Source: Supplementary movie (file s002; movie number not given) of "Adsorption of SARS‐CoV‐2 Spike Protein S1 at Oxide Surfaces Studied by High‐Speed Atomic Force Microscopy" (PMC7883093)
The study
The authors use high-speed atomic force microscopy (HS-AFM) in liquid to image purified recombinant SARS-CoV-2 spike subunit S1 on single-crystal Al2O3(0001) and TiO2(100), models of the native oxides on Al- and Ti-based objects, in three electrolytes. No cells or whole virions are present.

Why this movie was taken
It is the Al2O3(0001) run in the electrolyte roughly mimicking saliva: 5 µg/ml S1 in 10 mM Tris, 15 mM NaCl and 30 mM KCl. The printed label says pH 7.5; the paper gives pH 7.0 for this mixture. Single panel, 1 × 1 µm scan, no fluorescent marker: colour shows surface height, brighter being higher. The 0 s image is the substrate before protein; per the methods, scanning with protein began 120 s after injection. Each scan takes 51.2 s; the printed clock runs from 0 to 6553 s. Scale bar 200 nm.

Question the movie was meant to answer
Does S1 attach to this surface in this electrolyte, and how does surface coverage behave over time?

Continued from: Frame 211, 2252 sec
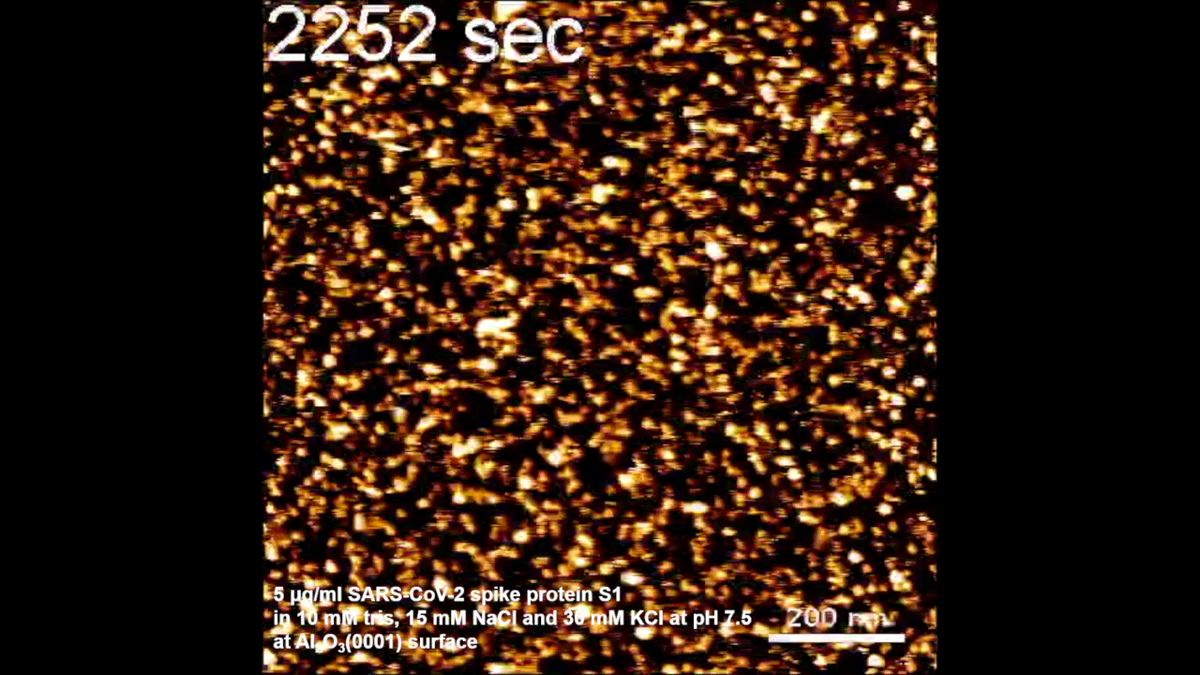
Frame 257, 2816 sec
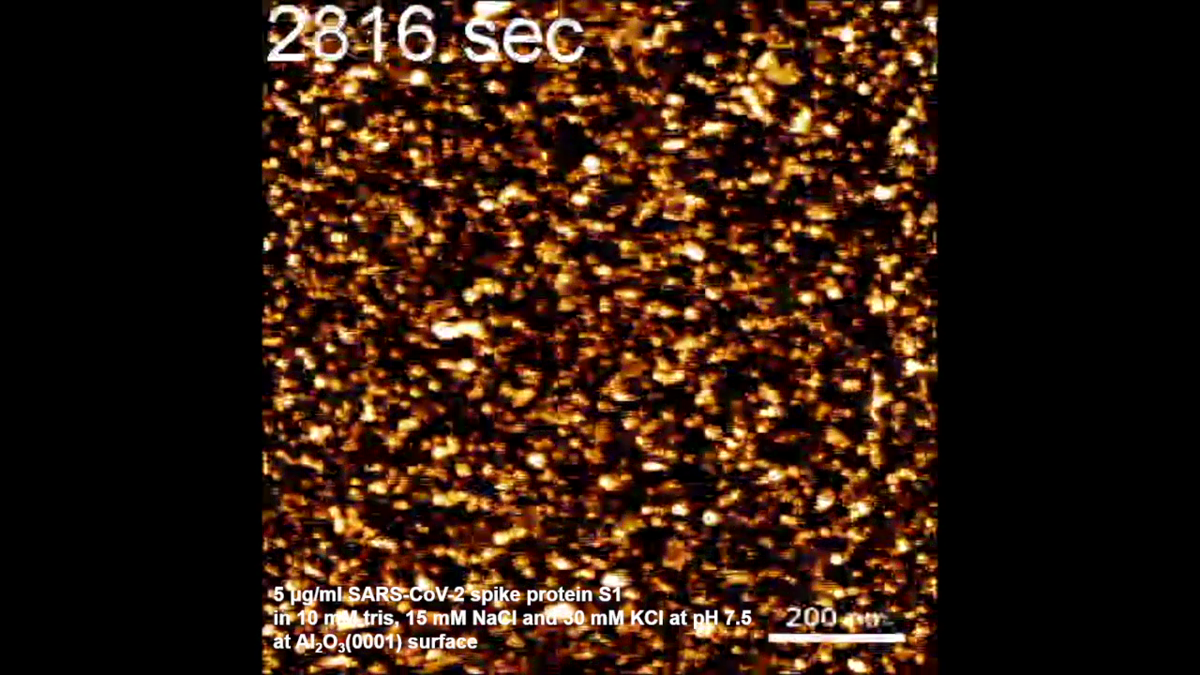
S1 coverage on the alumina stays close to steady, perhaps creeping upward. By 2816 s more low material lies in the gaps than at 2252 s, so S1 may still be settling slowly on free oxide. Sharpness and height contrast vary between scans, however, and patches of bare oxide remain.

The clearest gains are beside protein already there. The tall mid-field cluster holds as a single body through 2764 s, then is about 75 nm long at 2816 s. After allowing for about 30 nm of shared drift, its original body has stayed in place and the new material lies at one end. An S1 aggregate probably lodged there, or the tip pushed one against it, so the growth needs a later scan to confirm it. Just up-scan, a second deposit that is low at 2252–2355 s becomes prominent by 2457 s and persists, consistent with firmer capture. A compact deposit just down-scan keeps its height throughout, so it is a long-held neighbour rather than a new arrival.

Another cluster further down-scan broadens at 2355–2406 s and is compact again by 2508 s. Its core is firmly held; the extra material was probably weakly bound S1 or a tip effect.

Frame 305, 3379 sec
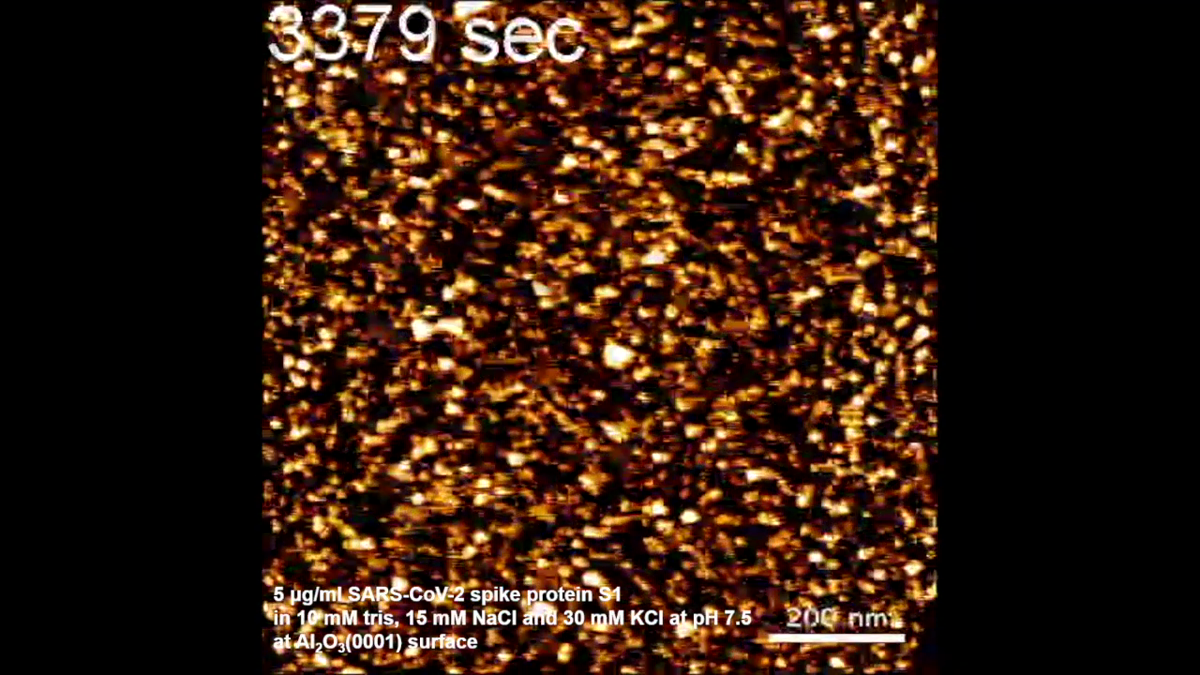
S1 coverage on the alumina stays near steady through 3379 s, but preformed aggregates probably still arrive and lodge. A tall deposit about 40 nm wide appears near the centre between 2816 and 2867 s, where only low material lay before. It then persists in every scan, with little drift. Arrival within one scan fits capture of an aggregate from solution, or one pushed in by the tip, better than gradual molecule-by-molecule growth.

The mid-field cluster remains about 75 nm long and becomes two-lobed, confirming that the material added at its end was held. A side arm at 3072–3174 s is gone by 3276 s, so its outer protein is probably less firmly attached.

Up-scan of the new aggregate, a bright deposit shifts about 30 nm relative to it between 3174 and 3276 s, too much for shared drift. It was probably displaced, or lost S1 at one end while gaining it at the other. Finer particles at 3276 s look fuller again by 3379 s, so no net gain is clear, and bare oxide remains.

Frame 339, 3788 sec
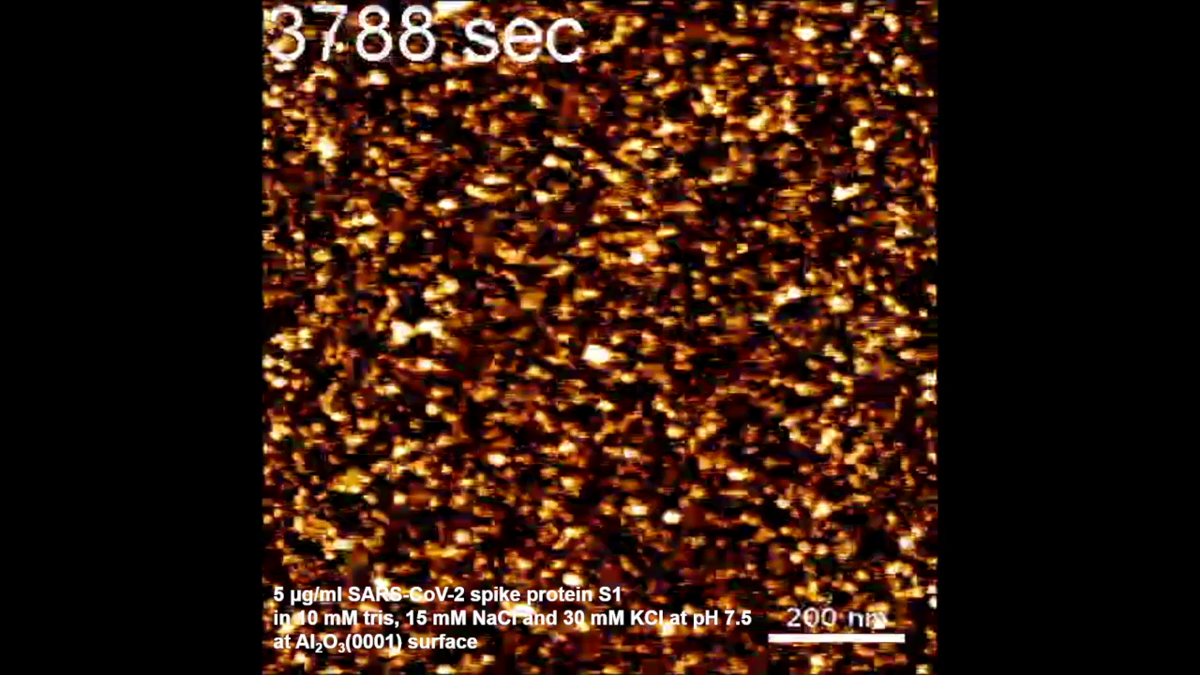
S1 coverage on the alumina stays near steady from 3379 to 3788 s: the gaps of bare oxide persist, and particle sharpness varies between scans by more than any net gain. Adsorption is therefore very slow now, or losses roughly match arrivals.

The central aggregate that lodged by 2867 s remains in place, as does the two-lobed mid-field cluster. Both drift about 30 nm with the stage while keeping their spacing, so their attachment has outlasted many tip passes. The cluster's waist looks narrower by 3788 s, perhaps because S1 between the lobes was lost or rearranged, although its apparent height also fluctuates between scans.

Smaller deposits can be less secure. One tall deposit between these two landmarks, slightly up-scan, drops out between 3379 and 3430 s and does not return at its former height. It probably desorbed, broke up or was dislodged by the tip; lower material remains nearby.

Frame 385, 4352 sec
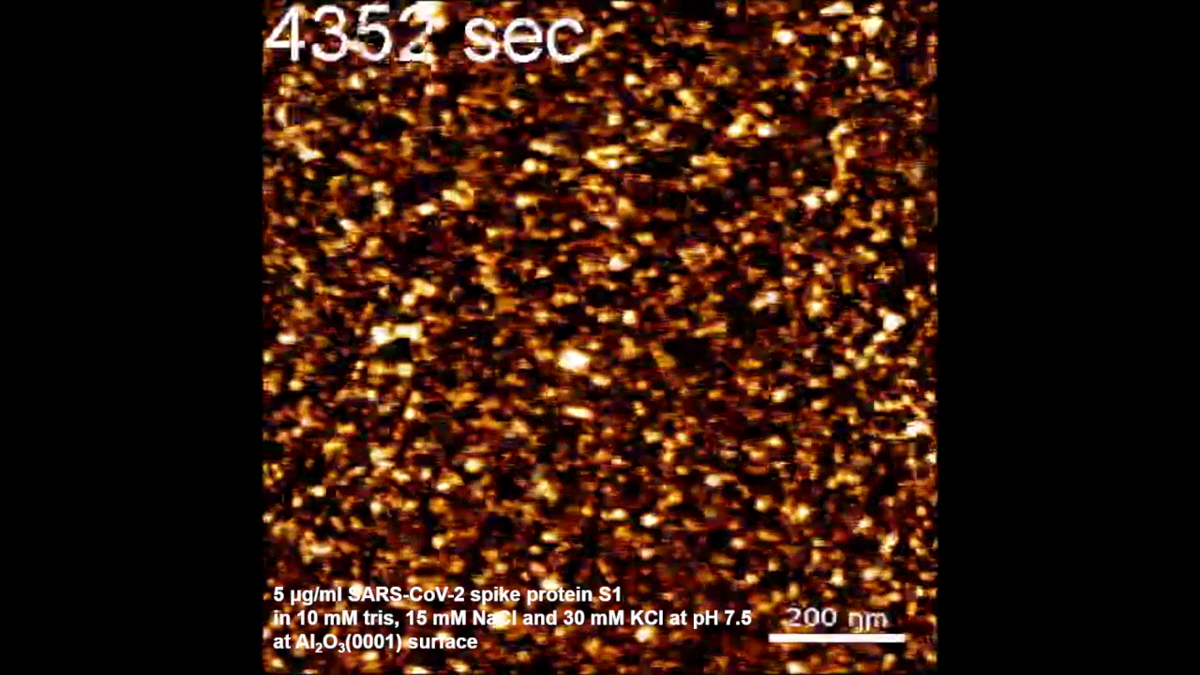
S1 on the alumina remains near steady from 3788 to 4352 s, and much of the layer is held for minutes rather than renewed quickly. The central aggregate, the two-lobed cluster and several compact deposits about 25 nm wide keep roughly the same spacing while drifting together by 30–35 nm. Slow exchange could still occur among the less distinctive particles, and bare oxide persists between them.

Occasional aggregates probably still lodge: a tall deposit about 30 nm wide appears between 4096 and 4147 s near the lateral edge of the field, level with the two-lobed cluster, and is still there at 4352 s. Edge distortion makes its arrival less certain.

The two lobes remain joined, so the narrower waist I noted at 3788 s did not lead to separation. The low patch just down-scan of the waist is already open at 3788 s and stays low in nearly every scan, so it is oxide that S1 has not covered rather than a fresh loss. Tip feedback beside a tall cluster could deepen it.

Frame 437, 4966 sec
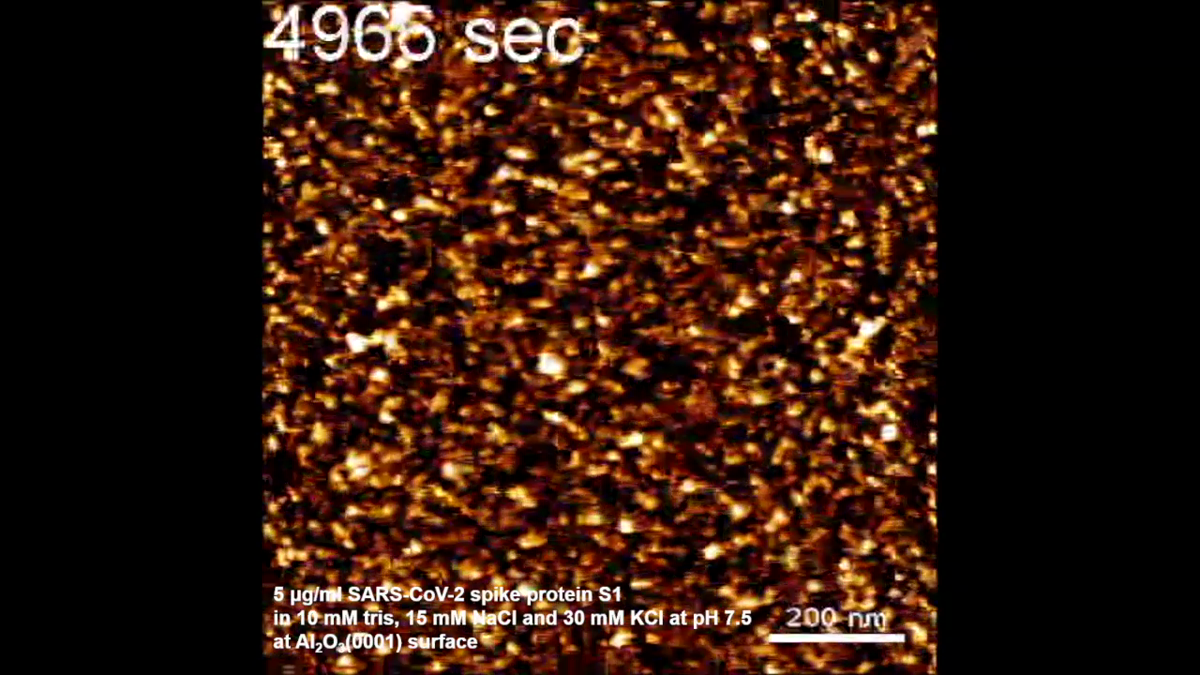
S1 coverage on the alumina remains near steady from 4352 to 4966 s, with slow local change rather than wholesale renewal. The central aggregate and two-lobed cluster persist in every scan, drifting together by about 30–35 nm, so both remain firmly held.

The link between the two lobes is less secure than the lobes themselves. It sinks to about a third of their display brightness at 4710–4812 s, then stands high again at 4915–4966 s, so material there probably left and was replaced or was moved to and fro by the tip, and the lobes have not lastingly separated. Just down-scan of the waist, the low patch shallows briefly at 4454 s and is deep again by 4710 s, so S1 has not durably filled it. The compact deposit beside it holds its place.

Up-scan of this cluster, a nearly bare patch about 40–50 nm wide stands out by 4505 s and is still open at 4966 s. That is room for several S1 molecules, so physical crowding alone does not explain the plateau; scarce favourable sites, repulsion from neighbouring S1 or slow delivery could contribute.

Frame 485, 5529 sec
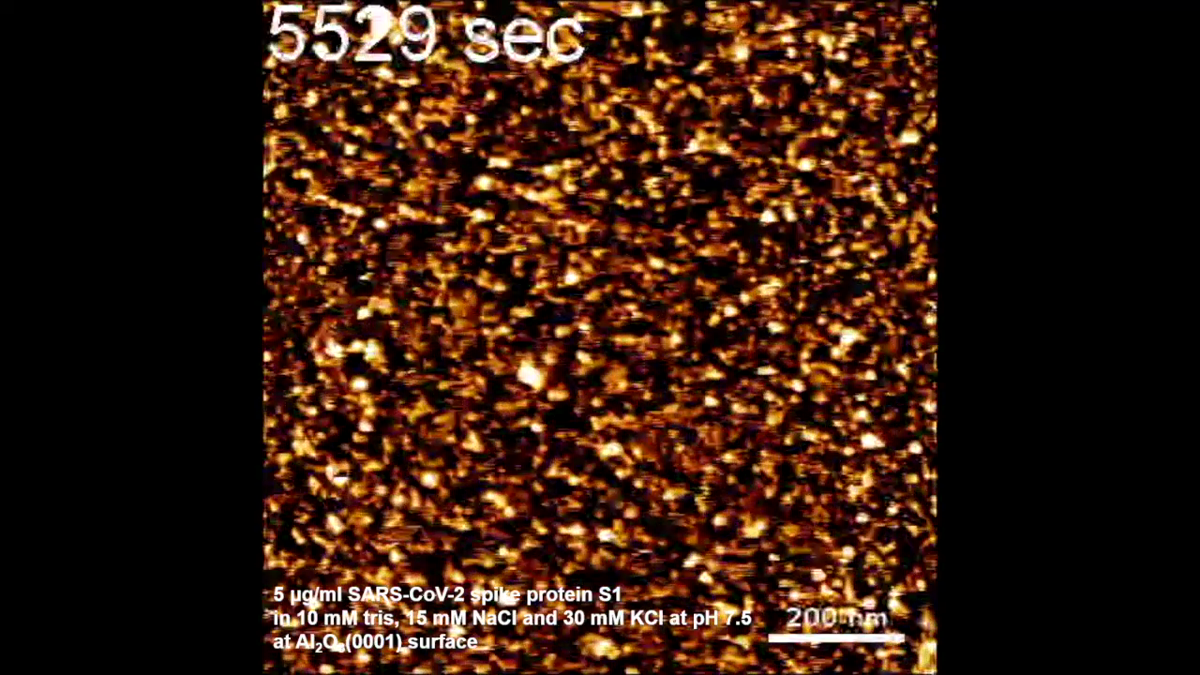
Most of the S1 layer stays put from 4966 to 5529 s, and coverage shows no clear net change. The central aggregate, the two lobes of the mid-field cluster and the compact deposit just down-scan of that cluster keep their spacing while drifting together by about 30–35 nm, so firmly held protein still survives repeated tip passes. Bare oxide remains between particles.

Loosely held material is lost at two places. Between 4966 and 5017 s the link between the two lobes drops away, and it stays low through 5478 s while the lobes themselves hold; at 5529 s they nearly touch again, so some protein may have returned or been pushed there. A deposit up-scan of the cluster, about 40 nm across through 5222 s, looks ragged along the scan lines at 5324 s and is reduced to a smaller spot by 5529 s. Its outer S1 was probably dragged away by the tip or desorbed, leaving a better-anchored core; a later scan must confirm this.

The nearly bare patch farther up-scan becomes less distinct, with low material across part of it. S1 may be settling there, but line streaking is too strong to call it filled.

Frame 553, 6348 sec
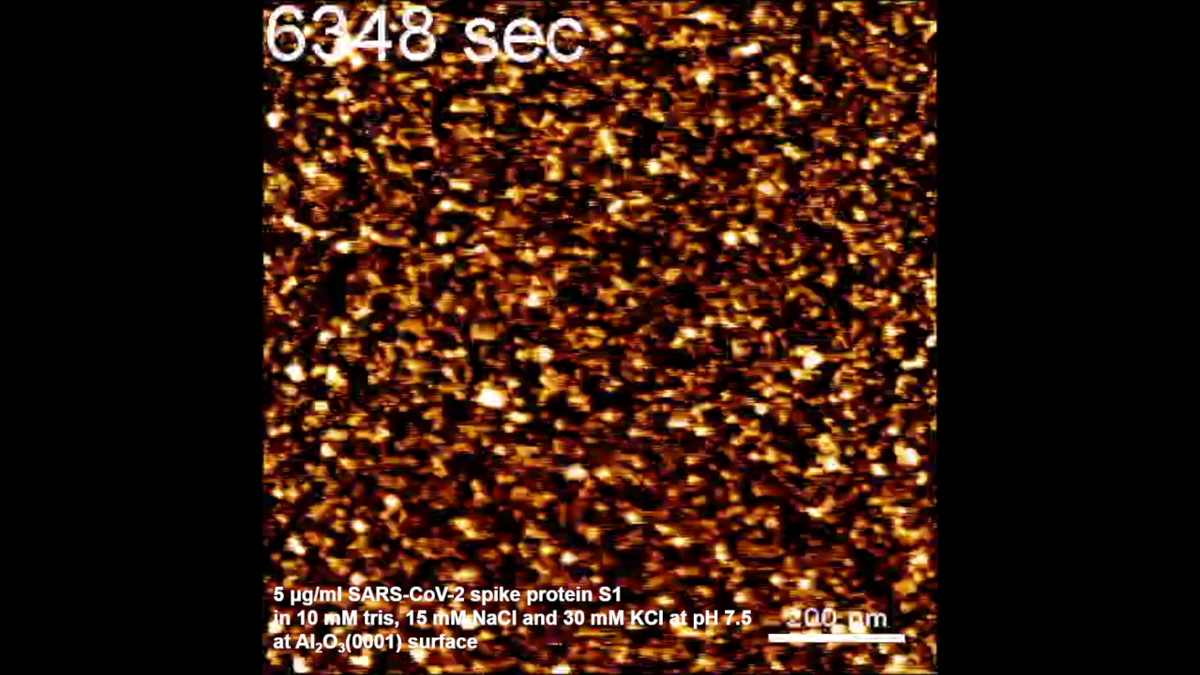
S1 coverage on the alumina shows no clear net change from 5529 to 6348 s, while firmly held protein survives another 14 minutes of scanning. The central aggregate, both lobes of the mid-field cluster and the compact deposit beside it drift together by about 65 nm and keep their spacing.

The lobes stay largely parted. The near-contact at 5529 s does not last: from 5580 s a gap separates them in most scans, partly bridged at 5990–6092 s and open again by 6144 s. Their centres stay about 50–60 nm apart, so the lobes did not migrate; S1 between them is probably weakly held and comes and goes, by desorption or under the tip, while the lobes are anchored. Changes in tip sharpness could also deepen or soften the gap.

The reduced deposit just up-scan remains a small spot, supporting an anchored core that lost looser material. Farther up-scan, a nearly bare patch is distinct at 5939 s and again at 6348 s. It lies where the earlier patch did once drift is allowed for, so S1 has not durably filled it, even though solution-borne protein could still reach it.

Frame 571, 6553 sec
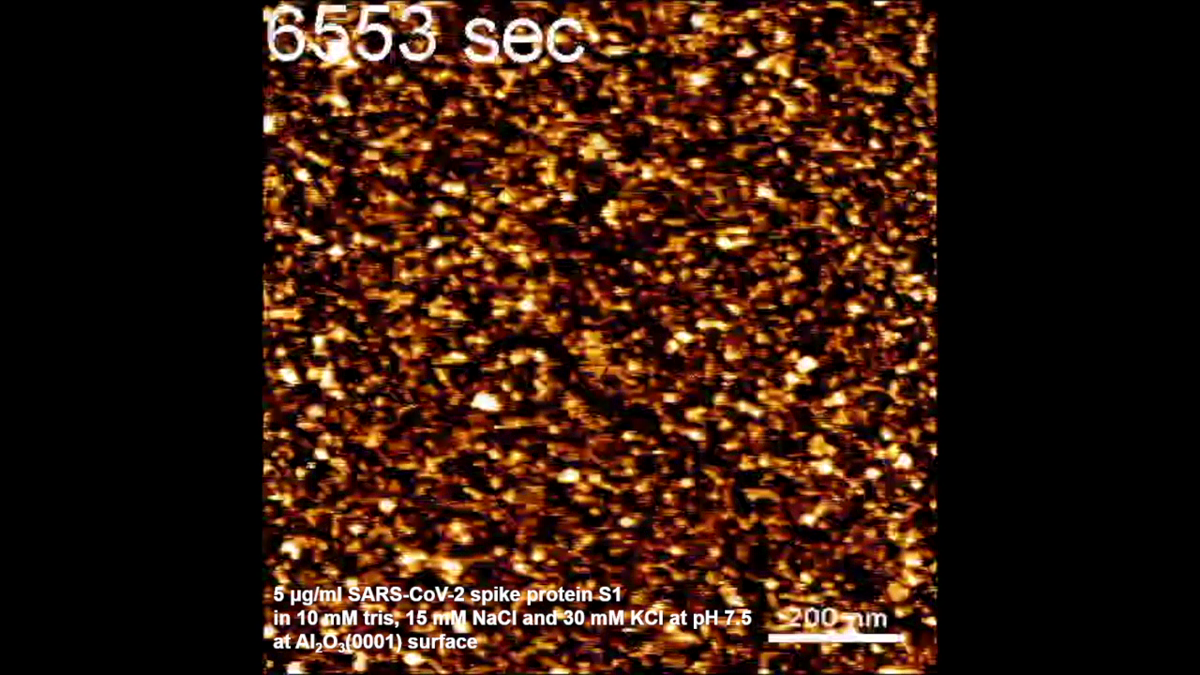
S1 remains attached at a near-steady density to the end of the run, but the surface can still take up larger pieces of protein. Between 6400 and 6451 s a tall, elongated deposit roughly 90 nm long appears down-scan of the central aggregate, where the 6400 s scan shows streaks. The streaks suggest loose S1 was moving under the tip before it lodged, though the tip may have pushed it there. By 6553 s it is lower and resolves into smaller deposits, probably through rearrangement or loss of its outer protein. The central aggregate and both separated lobes keep their places, drifting about 10 nm together.

The nearly bare patch is less distinct by 6553 s, but contrast varies too much to call it filled.

Overall, S1 attaches to alumina in this electrolyte fastest before and during the first few scans, which account for a little over half of the final particle density; most of the rest arrives more slowly over the next half hour, after which a dense, incomplete layer holds for over an hour. Firm anchorage dominates among traceable deposits; exchange of single molecules remains unresolved.

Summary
Soluble S1 meets bare hydroxylated alumina and binds through its own charged and polar patches, probably by electrostatic attraction and hydrogen bonding. The oxide is nearly featureless at 0 s, apart from one particle that predates the protein. By 51 s about 480 particles per square micrometre are attached, and by 153 s about 600. Density then changes little to 870 s, climbs to about 1000 by roughly 2000 s, and shows no lasting net change from there to 6553 s. Bare oxide remains between particles.

Within this layer individual deposits change. A tall cluster appears within one scan by 1996 s and lengthens by 2816 s; another aggregate lodges by 2867 s and stays to the end, drifting with the stage. Material linking the cluster's two lobes drops away at 5017 s and returns only partly and briefly, while the lobes hold. Some changes were probably caused by the tip, which visibly pushed an aggregate at 716 s.

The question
S1 does attach to Al2O3(0001) in this electrolyte, and the movie answers that clearly: compare 0 s with 51 s and 870 s. Coverage over time is also answered: a fast start, slower filling for about half an hour, then a near plateau. Slow creep within about 10% cannot be excluded, because contrast and sharpness vary between scans, and at high density neighbouring particles merge in the count. Whether the plateau means irreversible binding or balanced exchange stays open, since unlabelled single molecules cannot be followed at 51 s per scan.

This movie alone cannot identify the binding force, but the same study's runs on alumina in other electrolytes help. In 10 mM Tris alone about 1460 particles per square micrometre are there by 51 s; with 165 mM NaCl only about 185 are, and filling takes over half an hour. Salt slows the start, as expected if charge attraction helps capture S1. An electrokinetic isoelectric point near pH 4 is reported for the sapphire basal plane [PMC4084798], so it should be negative here, and the receptor-binding fragment is calculated to be positive at pH 7 [PMC9604293]. Aggregation in salt has been proposed instead for the slow monolayer formation [PMC9604293].

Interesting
Filling stops short of complete cover. A nearly bare patch 40–50 nm wide, distinct from 4505 to 4966 s, is open again in the same place at 5939 and 6348 s. Favourable sites may be scarce there, or bound S1 may repel newcomers. I am confident that gaps exist, but unsure of the cause. The 165 mM NaCl run ends denser, near 1450, despite its slow start; screened repulsion between S1 molecules could do that, but so could a sharper tip. Repeating all electrolytes with one tip while counting particles would test it.

Retention differs within a cluster. Cores stay while arms, bridges and outer material disappear, as in the deposit reduced by 5529 s. S1 touching oxide may hold better than S1 held by other S1. I am moderately sure of the pattern, less so of the cause, because the tip may strip loose protein. Lower force, unscanned control areas and a buffer rinse would help.

Large deposits appear within one scan, by 1996 s, 2867 s and again by 6451 s, so S1 may aggregate in solution. The first two appearances are clear, but their origin is uncertain; the last could be tip-pushed material. Light scattering, and imaging S1 freshly purified by size exclusion, would test this.

